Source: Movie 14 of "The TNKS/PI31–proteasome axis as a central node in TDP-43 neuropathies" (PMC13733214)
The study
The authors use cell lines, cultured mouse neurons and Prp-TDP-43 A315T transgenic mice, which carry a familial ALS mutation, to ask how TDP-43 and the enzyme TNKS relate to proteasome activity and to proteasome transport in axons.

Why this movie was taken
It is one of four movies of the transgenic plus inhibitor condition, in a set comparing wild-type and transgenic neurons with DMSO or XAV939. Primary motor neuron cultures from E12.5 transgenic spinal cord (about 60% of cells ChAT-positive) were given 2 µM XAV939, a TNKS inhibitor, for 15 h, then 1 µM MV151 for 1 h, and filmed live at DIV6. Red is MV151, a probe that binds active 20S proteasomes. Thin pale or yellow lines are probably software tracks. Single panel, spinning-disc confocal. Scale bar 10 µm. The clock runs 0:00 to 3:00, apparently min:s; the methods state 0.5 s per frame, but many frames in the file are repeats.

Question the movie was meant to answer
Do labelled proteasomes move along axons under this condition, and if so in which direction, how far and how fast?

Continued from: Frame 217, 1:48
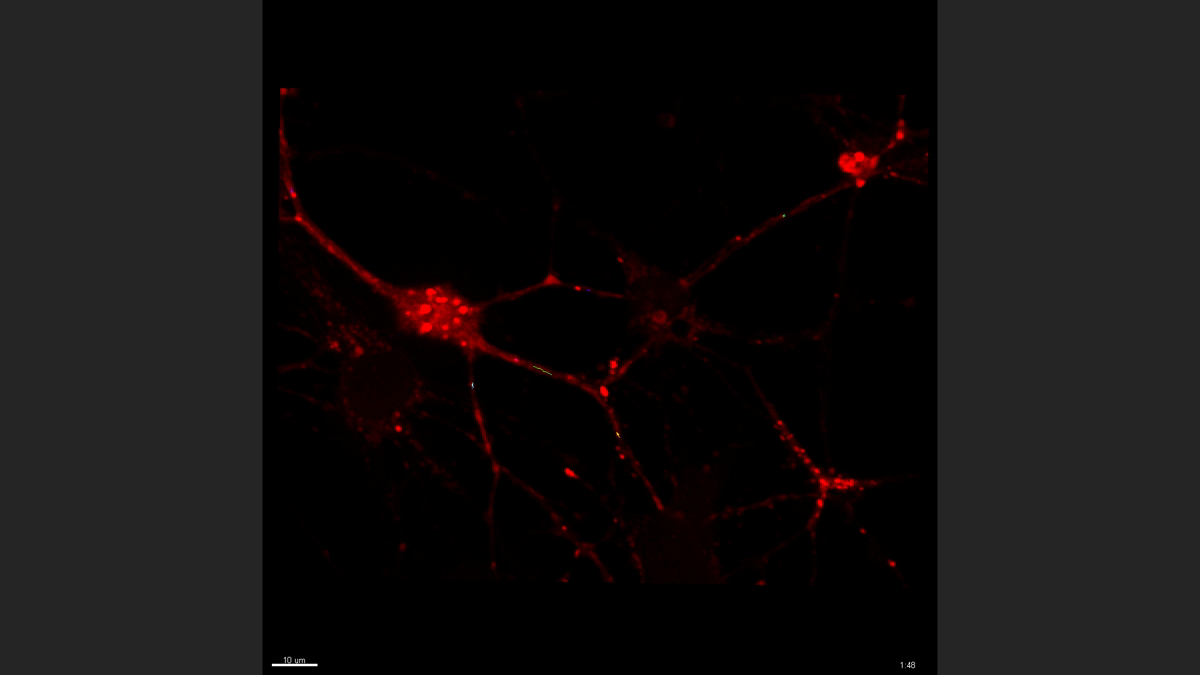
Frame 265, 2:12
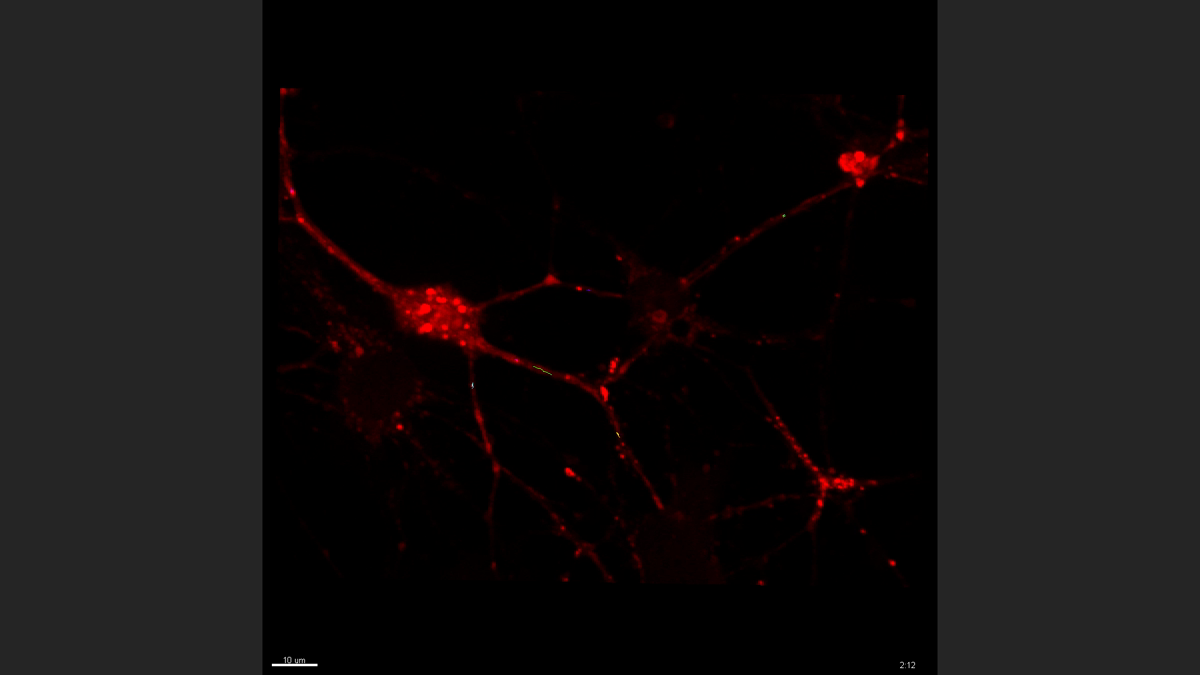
Transport continues in both directions, mostly slowly. In the beaded row beside the distant branched cluster, the punctum that began moving at 1:36 works its way past its neighbours and, by about 2:09, onto the thin neurite leading to the central soma. It covers about 5 µm, speeding up from about 0.1 to 0.4 µm/s after 2:03. Faster movement on leaving the row suggests that neighbouring cargo or tethers had been slowing it.

On the central neuron's lateral process, a faint punctum creeps about 4 µm farther inward. From 1:56 a brighter one sets out from the soma on the same process and moves about 4 µm outward by 2:12, so the process carries cargo both ways. The punctum approaching the far bright cell body covers about 6 µm more and reaches it by about 2:04.

The overlaid punctum between the bright and central neurons stops progressing toward the bright soma and sits slightly back toward the central neuron. This weakens a dynein explanation; tethered jiggling or neurite drift fits better.

The large branch-point punctum, the retained bodies and most somatic bodies keep their places; one small somatic body probably shifts 2–3 µm toward the neurite base. Whether XAV939 sets this balance remains untested here.

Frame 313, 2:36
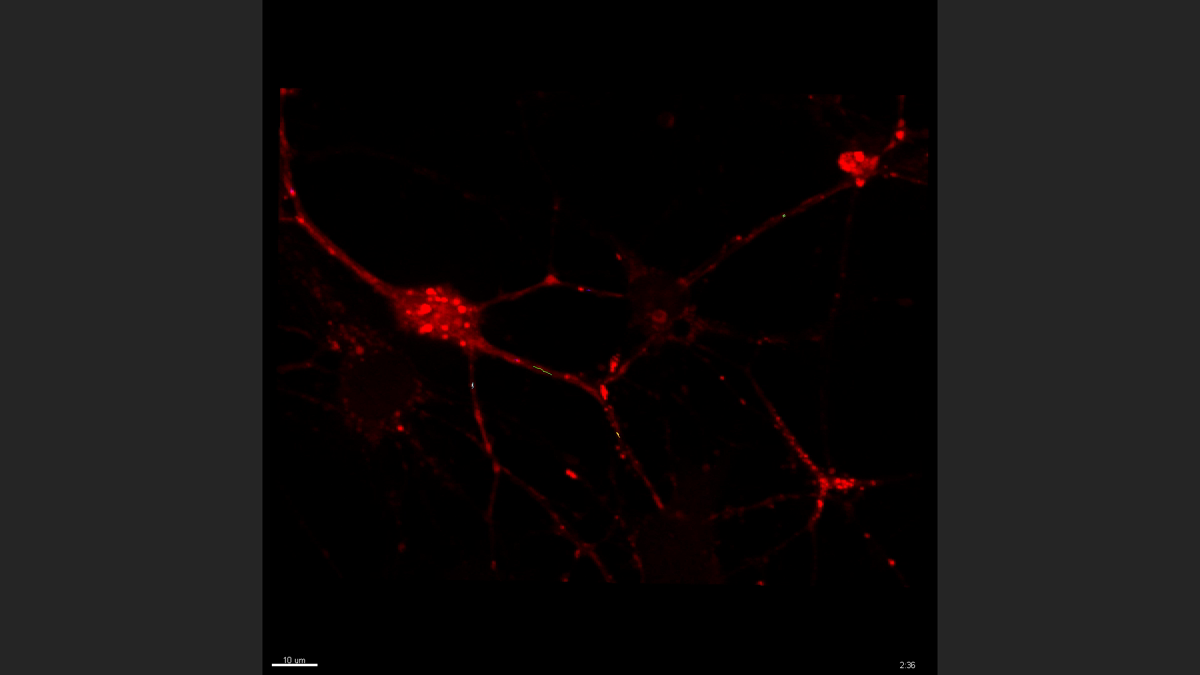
Fast outward transport joins the slower inward traffic, and the central neuron's processes carry both. On the thin neurite toward the distant branched cluster, the punctum that left the beaded row travels another 7 µm toward the central soma, at about 0.4 µm/s until 2:24 and then more slowly, almost stopping by 2:30. Dynein is a likely motor if this neurite belongs to the central neuron. A second punctum leaves the soma end at about 2:28 and lies some 11 µm farther out by 2:36, at about 1.5 µm/s. Seen continuously, this is one carrier, probably driven by kinesin.

On the lateral process of the same neuron, the outward punctum that had been creeping accelerates at 2:16 and runs about 11 µm at 1.6 µm/s, stopping by 2:23 beside a stationary punctum. It passes the faint inward carrier on the way.

On the long process from the far bright cell body, a new punctum emerges at about 2:19 and has moved about 18 µm toward the distant branched cluster by 2:36, at 1.1 µm/s.

The large branch-point punctum, retained bodies and most somatic bodies stay anchored. Fast transport is therefore readily possible in XAV939-treated mutant neurons, but any change in its frequency needs the DMSO comparison.

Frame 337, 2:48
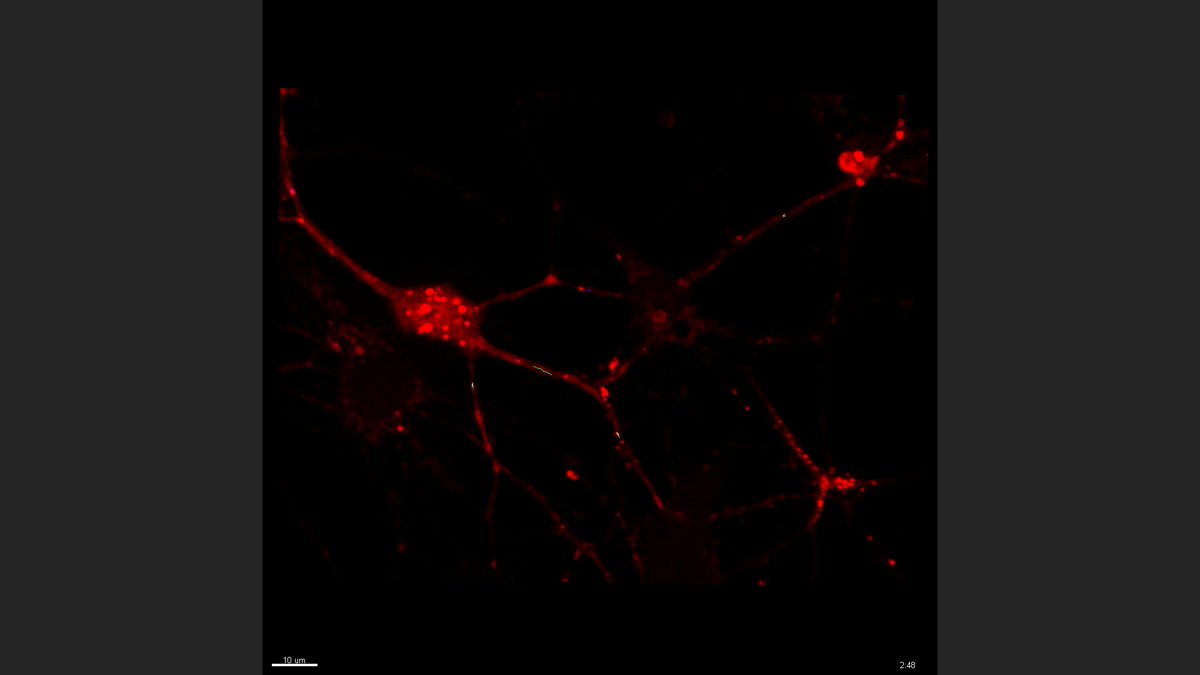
Two active proteasome carriers pass each other on the thin neurite between the central neuron and the distant branched cluster. The outward-moving punctum covers about 1.5 µm by 2:37, pauses until 2:44 within half a micrometre of where another punctum had rested until 0:48, then advances about 7 µm by 2:48, near 1.7 µm/s. The inward-moving one stays nearly still until about 2:40, then moves about 3 µm farther toward the central soma. They overlap at 2:46 and separate again. The outward carrier is rounder and brighter and the inward one dimmer and elongated both before and after, so each most simply keeps its own direction. Opposite movements on one neurite rule out slippage of the whole process, and fit kinesin and dynein working on separate cargo. The shared stopping place may mark a local obstacle or docking site.

On the long process from the far bright cell body, the outward punctum advances about 10 µm more at 0.9 µm/s. A further carrier enters that cell's faint upper process at 2:36 and runs about 10 µm inward.

The large branch-point punctum, retained bodies and most somatic bodies remain anchored. XAV939-treated neurons thus still show two-way transport.

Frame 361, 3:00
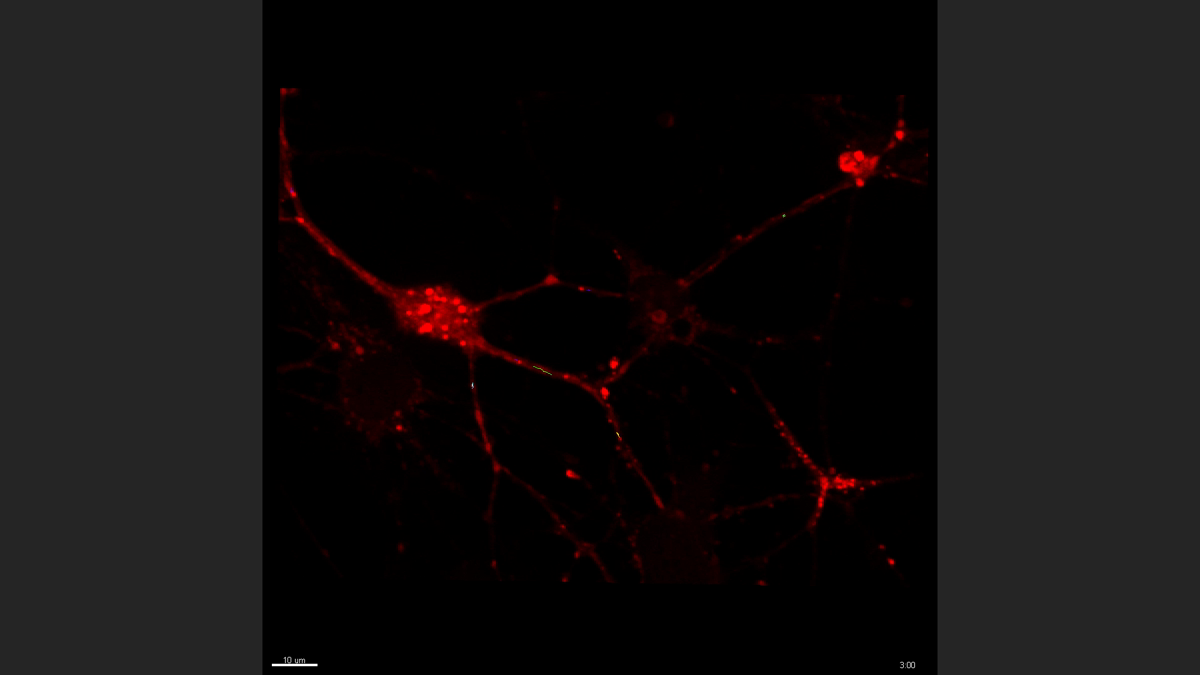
The active proteasome cargo ends the recording still making fast runs. On the thin neurite between the central neuron and the distant branched cluster, the outward carrier covers another 8 µm at about 1.6 µm/s, reaches the beaded row at about 2:53 and settles among its puncta. The carrier it passed stays put, so neurite slippage cannot explain this run, and a kinesin remains the likely motor if plus ends point outward. Its arrival shows that at least some of the row's stationary cargo is delivered there by transport.

Beyond the cluster, the spot that had only edged outward holds until 2:56, then moves about 3 µm farther by 3:00, near 0.8 µm/s. On the long process from the far bright cell body, the outward punctum keeps running, about 10 µm more, and the inward carrier on that cell's other process reaches the soma border by about 2:52.

The retained pair tightens into a rounder body without leaving, and the large branch-point punctum and most somatic bodies remain anchored throughout. Under XAV939, labelled cargo thus moves both ways beside a large stationary pool; whether TNKS inhibition restored, reduced or left this unchanged cannot be judged without the DMSO and wild-type cultures.

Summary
Motor neurons must supply proteasomes to sites far from the soma; PI31 has been described as an adaptor for dynein-mediated proteasome transport in axons (PMC12148024). Here MV151 labels active proteasomes diffusely in somata and neurites and in discrete puncta, many of which stay anchored for three minutes, including the large branch-point punctum and most round somatic bodies.

Other puncta move throughout the recording, mainly on faint processes. Three carriers run outward along the long process from the far bright cell body, between 0:00 and 1:04 and again from 2:19, at 0.7–1.1 µm/s for 30–45 µm. A faint carrier crosses the central neuron's upper neurite to its soma between 0:28 and 1:00, about 45 µm at 1.4 µm/s, overtaking a slower punctum. A pair leaves the branch-point cluster around 0:30, reaches the central soma by 0:41, and one member returns at 1:10–1:20. The thin neurite toward the distant cluster carries slow inward cargo and fast outward cargo, which pass each other at 2:46.

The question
Largely answered for this field. Labelled puncta move in both directions relative to the nearest soma, from a few to about 45 µm, at about 0.2–1.7 µm/s with pauses of seconds to a minute. On the thin neurite, the two outward carriers move at about 1.5 µm/s and the inward ones at about 0.4–0.5 µm/s; on the upper neurite, however, an inward run is also fast. Without an axon marker, anterograde and retrograde remain provisional, and dim runs are easily missed, so no reliable mobile fraction follows. Puncta also move in the one wild-type DMSO and one transgenic DMSO movie compared, at different magnification and labelling; single fields cannot show whether XAV939 changes transport.

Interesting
First, the branch-point cluster releases a pair, retains larger bodies and takes one carrier back. Branch points may act as exchange sites for proteasome carriers. Confidence is high for the departure and return, low for a dedicated depot. Photoactivating a tagged proteasome subunit there, with microtubules labelled, would test it.

Second, the round somatic bodies and some shaft bodies are far larger than single proteasomes and persist while changing shape slightly. They may be endolysosomes holding probe or proteasomes, or proteasome assemblies. I am confident they persist, unsure what they are. LAMP1 and proteasome-subunit co-labelling, plus epoxomicin competition before MV151, would distinguish these; the same test should be applied to the fast puncta.

Third, the longest runs occur on faint processes, whereas the brightest neuron's shafts show little resolved transport. Mobility may differ between cell or process types, but diffuse signal could hide moving puncta, so confidence is low. Sparse subunit tagging with ankyrin-G, MAP2 and ChAT staining afterwards would test this.

